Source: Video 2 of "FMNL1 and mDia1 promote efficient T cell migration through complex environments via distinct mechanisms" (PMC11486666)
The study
The authors compare wild-type (WT) T cells with T cells lacking FMNL1 or mDia1, in lymph nodes, on flat surfaces and in 3D collagen gels, to ask what each formin does in T cell movement.

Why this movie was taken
It is part of the lymph node imaging, here for mDia1. WT and mDia1 knockout (KO) T cells were activated in culture, labelled with different dyes (CFSE or VPD), mixed 1:1 and injected into WT recipient mice. After 18-24 h the lymph nodes were removed, kept warm and perfused with oxygenated medium, and imaged by two-photon microscopy. Red: WT cells; green: mDia1 KO cells. These are whole-cell dyes, not reporters of a protein. Coloured lines are software tracks showing each cell's path over the previous 10 min. Single panel, Z-stacks (3 µm steps) about every 30 s for about 30 min; clock in min:s, scale bar 40 µm.

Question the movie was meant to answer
Does loss of mDia1 affect how activated T cells move within a lymph node, compared with WT cells in the same tissue?

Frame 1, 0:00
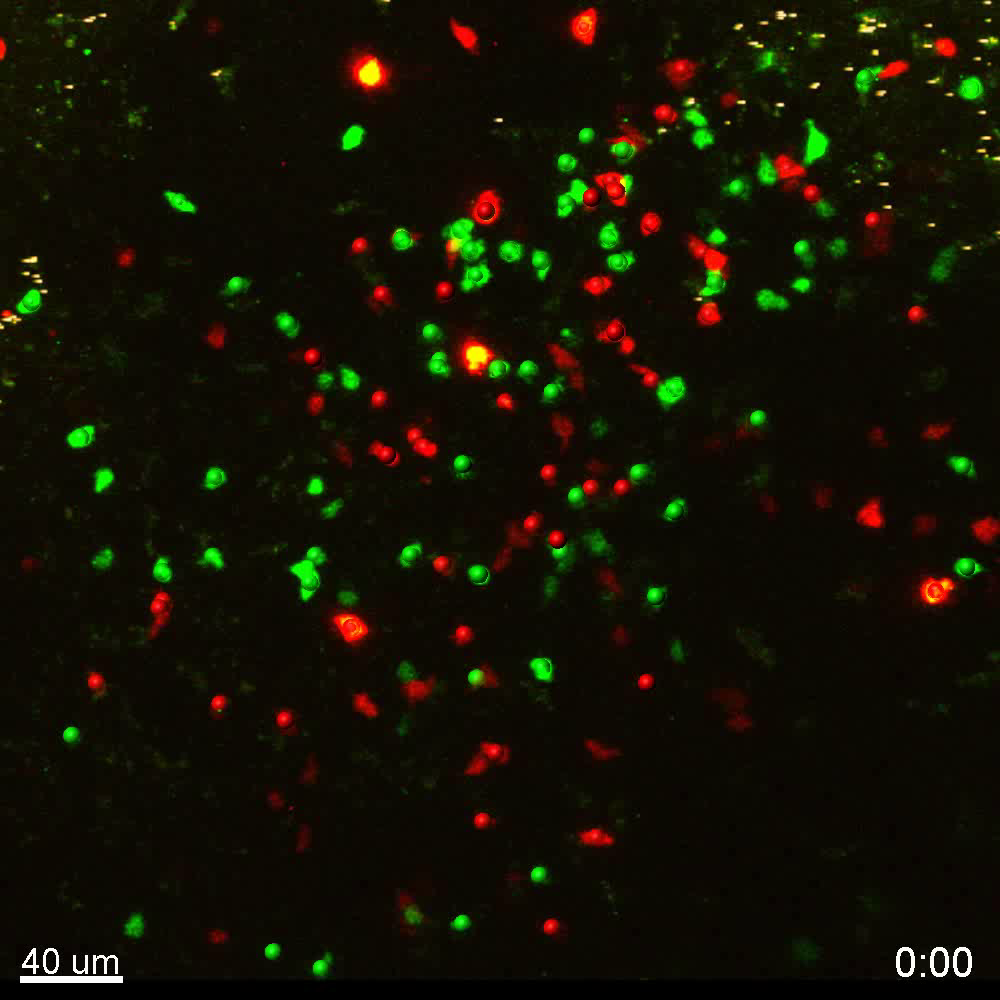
These are activated T cells inside a lymph node, where lymphocytes normally crawl in an amoeboid way through tightly packed neighbours and along a network of stromal fibres, scanning dendritic cells for antigen. In other work, chemokines such as CCL21 keep them moving: actin polymerises at the front while myosin contraction squeezes the rear and nucleus forward. mDia1, a formin activated by Rho GTPases, nucleates and elongates unbranched actin filaments, whereas Arp2/3 builds branched networks. Because WT and mDia1 KO cells share one node, they meet the same chemokines, stroma and crowding, so a consistent difference in their paths would point to the T cells themselves.

At the start, both genotypes are already within the tissue and intermingled, densest in the upper central part of the field, so lacking mDia1 did not prevent KO cells from reaching the node; how efficiently they entered cannot be judged here. The dark space between them is probably filled with unlabelled host cells and stroma. Some cells of each genotype are elongated or irregular, as expected of crawling cells, while others look compact, though the smooth spheres are tracking markers that hide true shape. A few very bright bodies with signal in both channels may be autofluorescent or dye-laden phagocytes. No paths have accumulated yet, so motility is still unknown.

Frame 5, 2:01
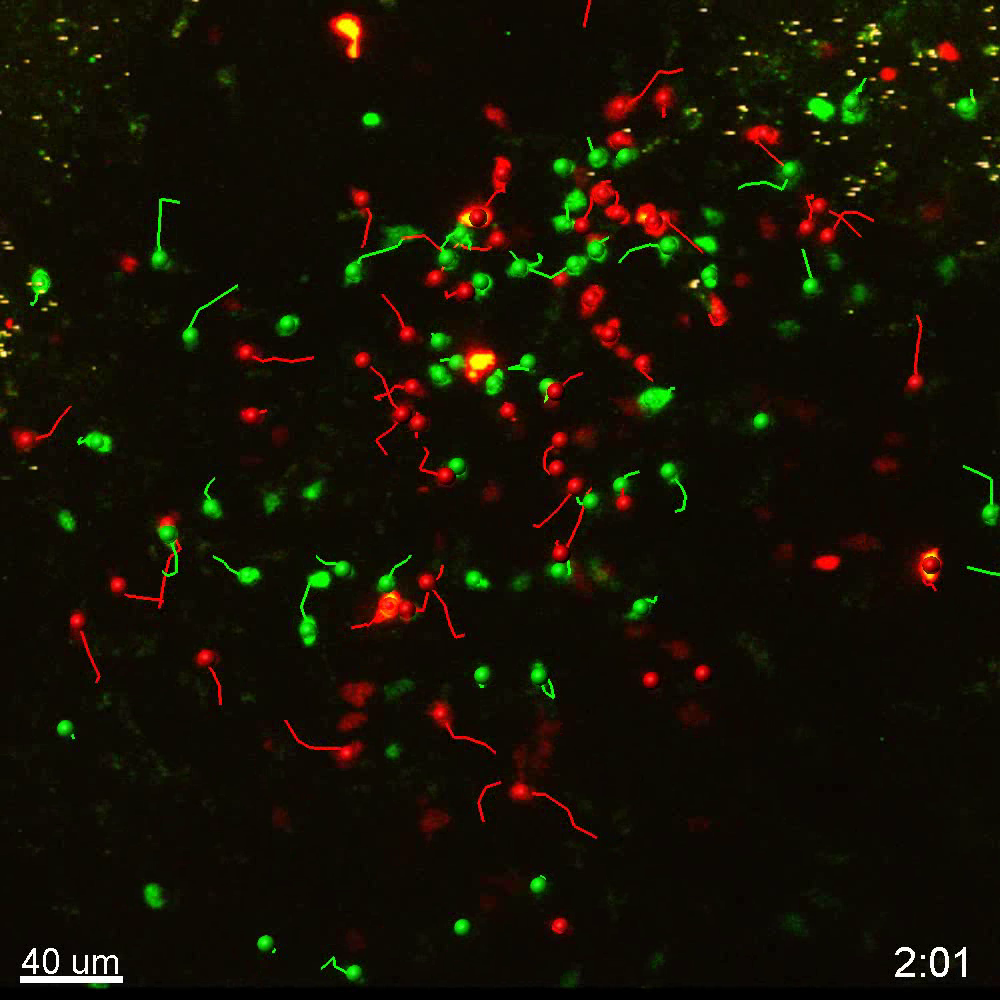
T cells of both genotypes are crawling, and they do so individually: over two minutes neighbouring cells leave paths in different directions, so this is active migration rather than tissue drift. The farthest-moving WT cells cover roughly 30-35 µm, about 15 µm/min, and a few KO cells in the crowded upper region travel comparably far. mDia1 is therefore not strictly required for rapid crawling; Arp2/3 or other formins, including FMNL1, may supply enough actin assembly.

Within each genotype speed varies widely. Many KO cells leave short or hooked paths, including those lingering beside the central bright body, while longer paths look more common among WT cells. Some WT cells also barely move, however, and motion in depth is hidden, so any deficit is only tentative.

The uppermost bright body shifted almost 20 µm and stretched into a tailed shape, making it a motile cell, perhaps a heavily labelled T cell rather than a phagocyte as I suggested; the central one stayed put.

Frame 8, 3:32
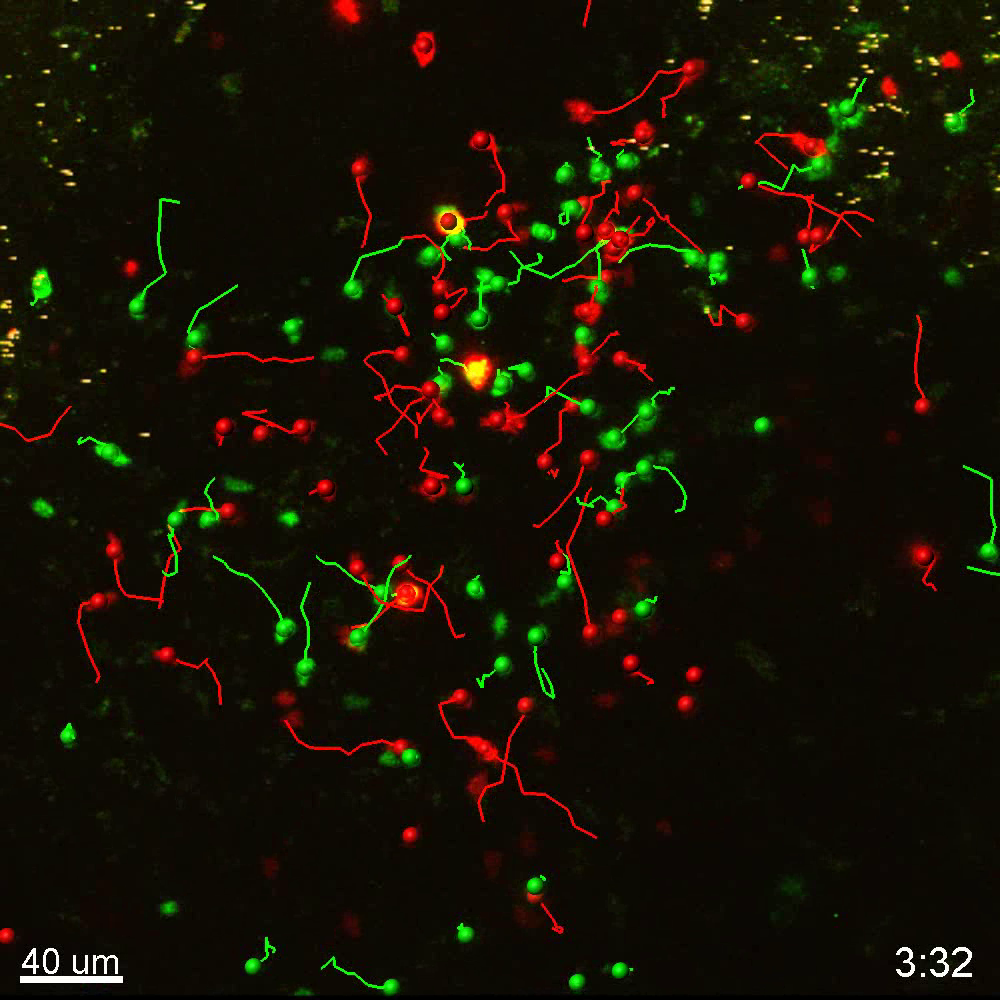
T cells of both genotypes are crawling in a stop-and-go manner, so the difference suggested earlier may lie partly in how long each run lasts. One WT cell below the centre travels about 34 µm in 90 s, over 20 µm/min, and others extend fairly straight paths approaching 50-60 µm since the start. Some mDia1 KO cells also run well, including neighbours in the lower left that cover about 25 µm, reinforcing that mDia1 is dispensable for active locomotion.

Yet one KO cell that had made a long run on the left has nearly stalled, and a WT cell crawls up against it by 3:32; its KO neighbour, after an equally long run, keeps going for about 20 µm. KO cells beside the central bright body still hardly move. Some WT cells slow too, so pausing is not unique to KO cells. Without mDia1, protrusion or rear contraction may be harder to sustain, but contact with host cells could also cause pauses.

One bright KO patch resolves into two separating cells, probably neighbours that had overlapped; division is not demonstrated.

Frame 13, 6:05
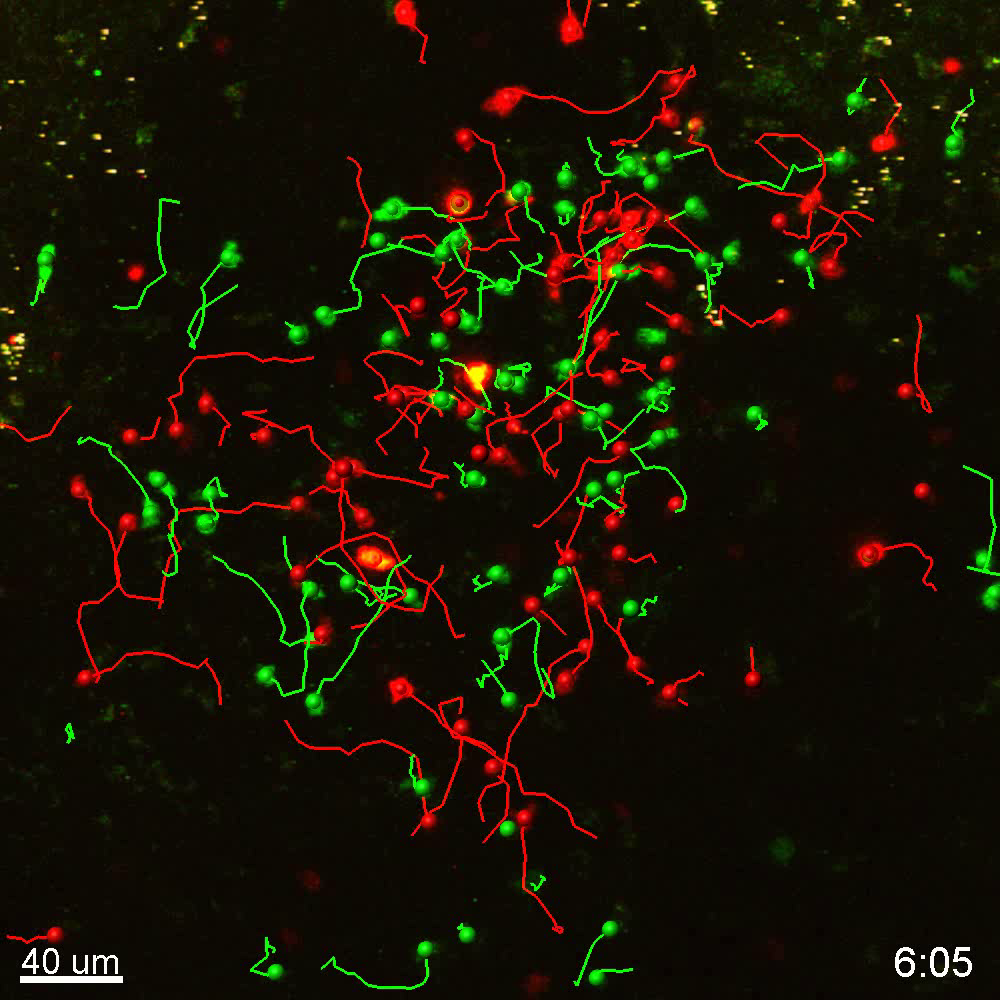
MDia1 KO cells can turn and restart: one on the left that I described as nearly stalled has reversed and run roughly 35 µm back along its earlier course, so its stop was a pause with repolarisation, not lasting arrest. Another KO cell travels about 30 µm down a narrow corridor right of the central bright body, while a second KO cell appears to pass it going the other way. WT paths line the same corridor, so both genotypes are probably following a shared stromal fibre, unlabelled here, that guides them without setting direction.

The contrast nevertheless persists. Many WT cells add gently curving runs of about 30 µm, while KO cells beside the central body and to its right keep making tight, hooked paths. Loss of mDia1 may therefore reduce how often cells sustain a polarised run, leaving the machinery for running intact. The overlap is wide, and cells leaving the imaged depth cut some paths short.

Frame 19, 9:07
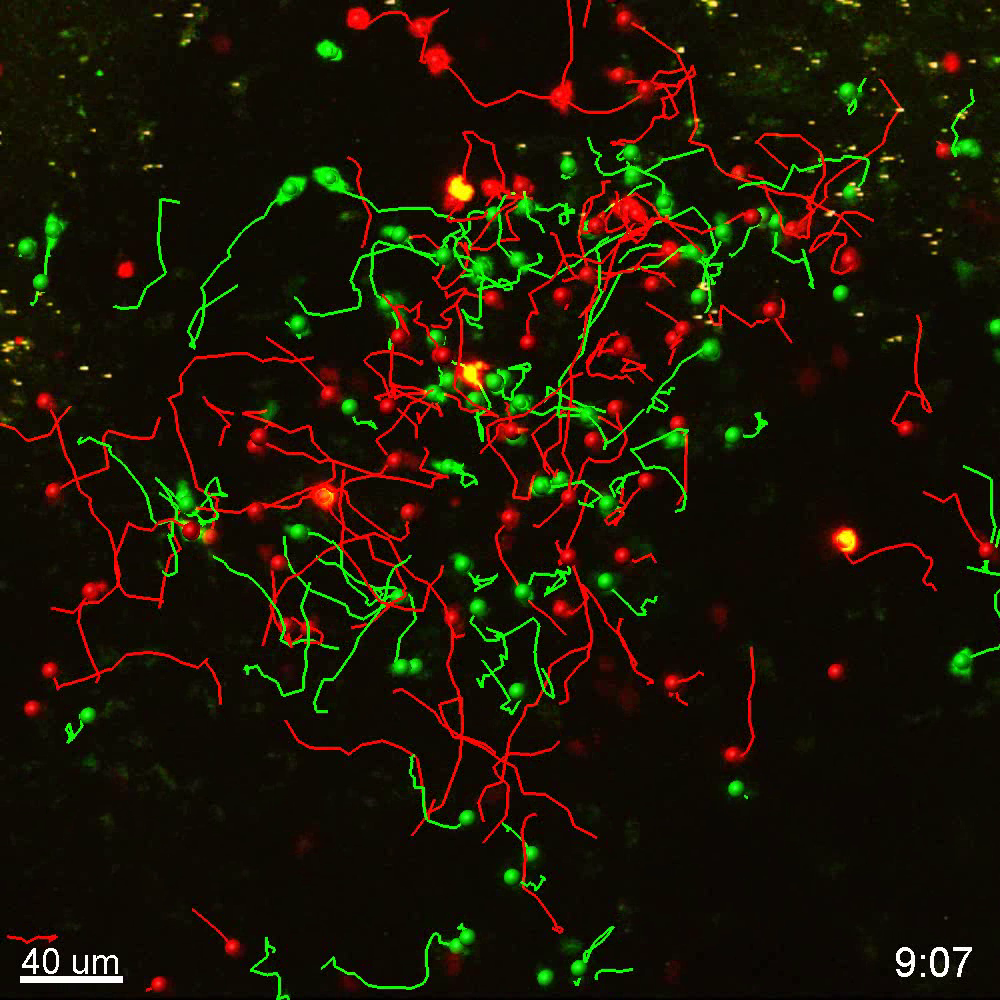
MDia1 KO cells can still polarise and sustain runs. The left-hand cell that reversed earlier has continued about 35 µm, curving toward a second KO cell that meanwhile crawled about 27 µm to meet it, slowing in the middle and covering half that distance in the last minute. Both are irregular or tapered, suggesting that front-rear organisation survives without mDia1. WT cells pause too: one in the lower right travels about 30 µm, then nearly halts for the final minute, while two near the top each cover a similar distance.

KO cells still linger in tight loops beside the central bright body and in the left-hand cluster, supporting less frequent runs rather than lost ability. Local contacts with host cells could also hold them there.

Below the centre, several WT cells have disappeared, leaving only their trails, probably because they left the imaged depth; this truncates some long runs.

The lower-left double-signal body has crawled about 30 µm, so, like the uppermost one, it is a motile cell; only the central body remains fixed and could be a host phagocyte.

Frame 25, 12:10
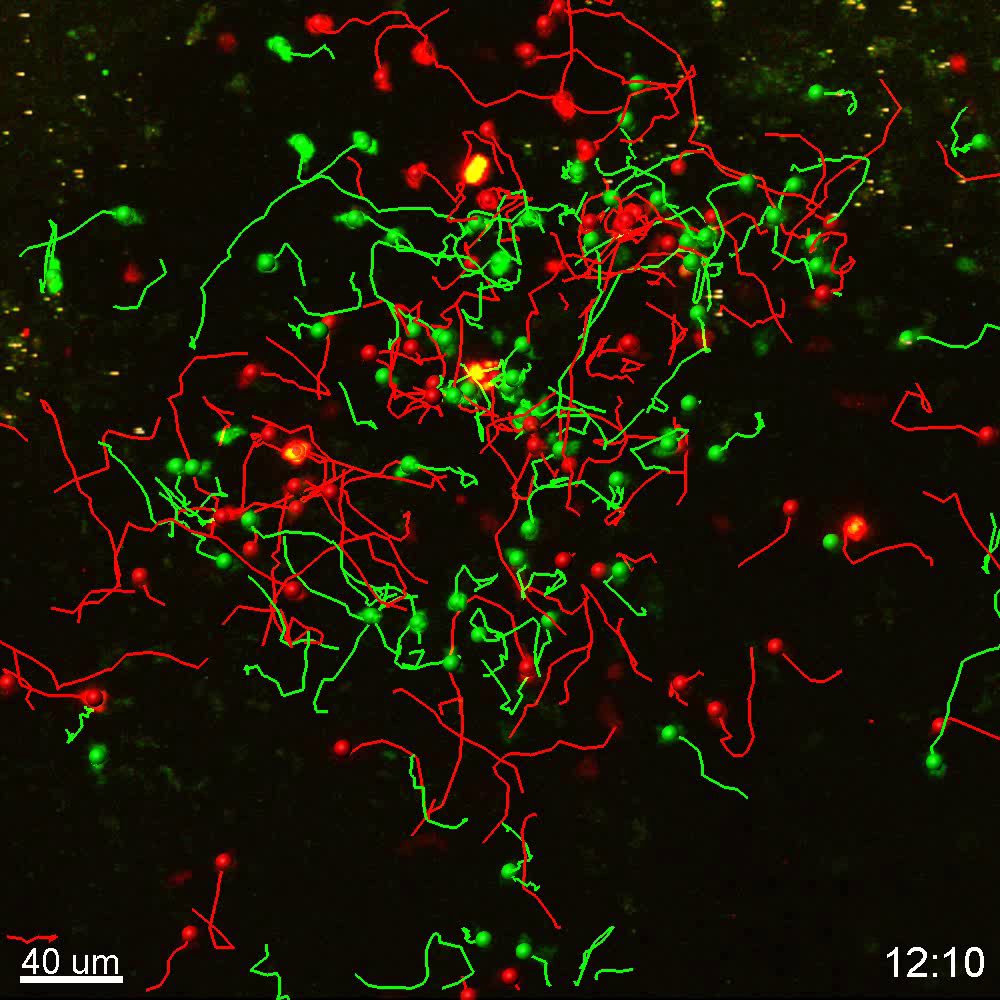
KO cells can meet and let go of each other, so contact need not trap them: the two elongated cells at the upper left came together, overlapped for about a minute and a half, then separated and moved some 15-20 µm on. Both kept tapered or irregular bodies, so their polarity survived or was quickly rebuilt. Two other KO cells, at the lower right and right margin, each ran about 40 µm in three minutes (roughly 13 µm/min), matching good WT runs. With the 10-min path window now full, path lengths at this point stop growing simply with time.

Stalling is not specific to mDia1 loss either. A WT cell at the upper right still circles tightly, while the one that halted at the lower right has doubled back about 20 µm. It is more common in KO cells, however: since the start they are nearly still (under 3 µm/min) in about 41% of half-minute steps, against 26% for WT, and they average about 5 µm/min in the image plane against 7. The same gap separates cells more than 60 µm from the central body, so dwelling there does not create it.

The fixed central body now shows short projections, strengthening the idea of a host dendritic cell or macrophage. KO cells, with WT cells nearby, still dwell around it, perhaps held by contact.

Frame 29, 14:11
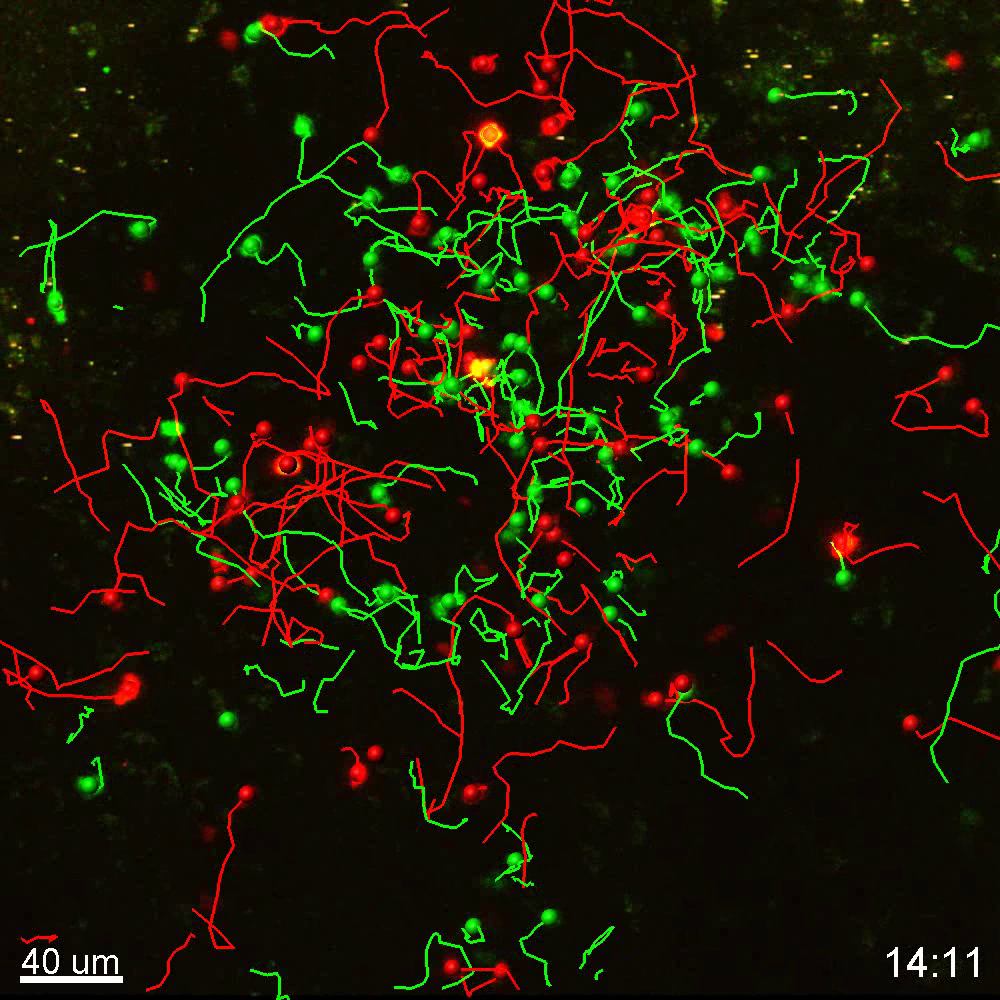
Both genotypes keep switching between runs and local turning, and loss of mDia1 does not hold a cell in place permanently. In the left-hand cluster, three KO cells that sat side by side have begun to spread apart, while a neighbouring KO cell ran about 20 µm, so that cluster is not a lasting trap. Other KO cells near the right and upper-right margins cover roughly 15-25 µm in two minutes.

The steadiest run is by a WT cell on the right, which travels about 40 µm almost straight, near 20 µm/min, adding about 10 µm at each step. Its path appears split into two tracks, so line length understates its persistence. Such regular advance suggests actin assembly at the front and rear contraction stay coupled.

A KO cell in the lower right meets a WT cell and slows beside it, so contact is a plausible cause of pausing. KO cells still gather around the fixed central body, but those more than 60 µm away also lag in these two minutes, averaging about 4 µm/min against 7 for WT cells.

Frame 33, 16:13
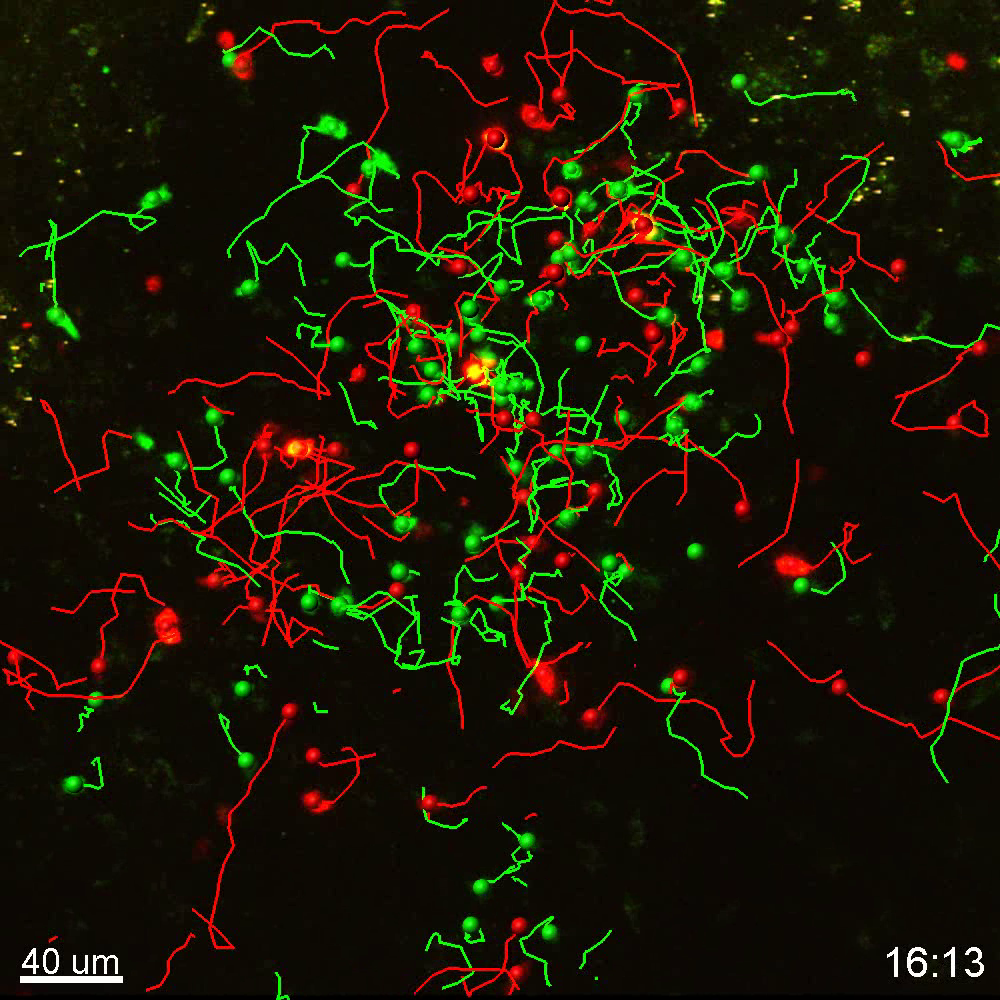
T cells of both genotypes keep running and pausing, and contact outcomes differ between cells. In the lower right, the KO cell that slowed beside a WT cell has stayed within about 10 µm of it, with both nearly stationary, while another WT cell ran about 25 µm away. At the right, a KO cell and a large bright WT cell crawl in the same direction for roughly 17-23 µm, probably along shared tissue structure, so this KO cell can match a slow-moving WT neighbour.

The longest sustained runs are still easiest to find among WT cells: one in the lower left adds about 10 µm at each of three successive steps, and the steady right-hand runner continues almost straight but slows to about 14 µm/min as it reaches another WT cell. A KO cell in the lower left waits, then accelerates over about 17 µm, which fits delayed or less frequent polarised runs. KO cells remain crowded beside the central body, but KO cells more than 60 µm from it have so far been just as slow (about 4.7 µm/min, against 7 for WT cells there), so local retention cannot be the main reason for the lag.

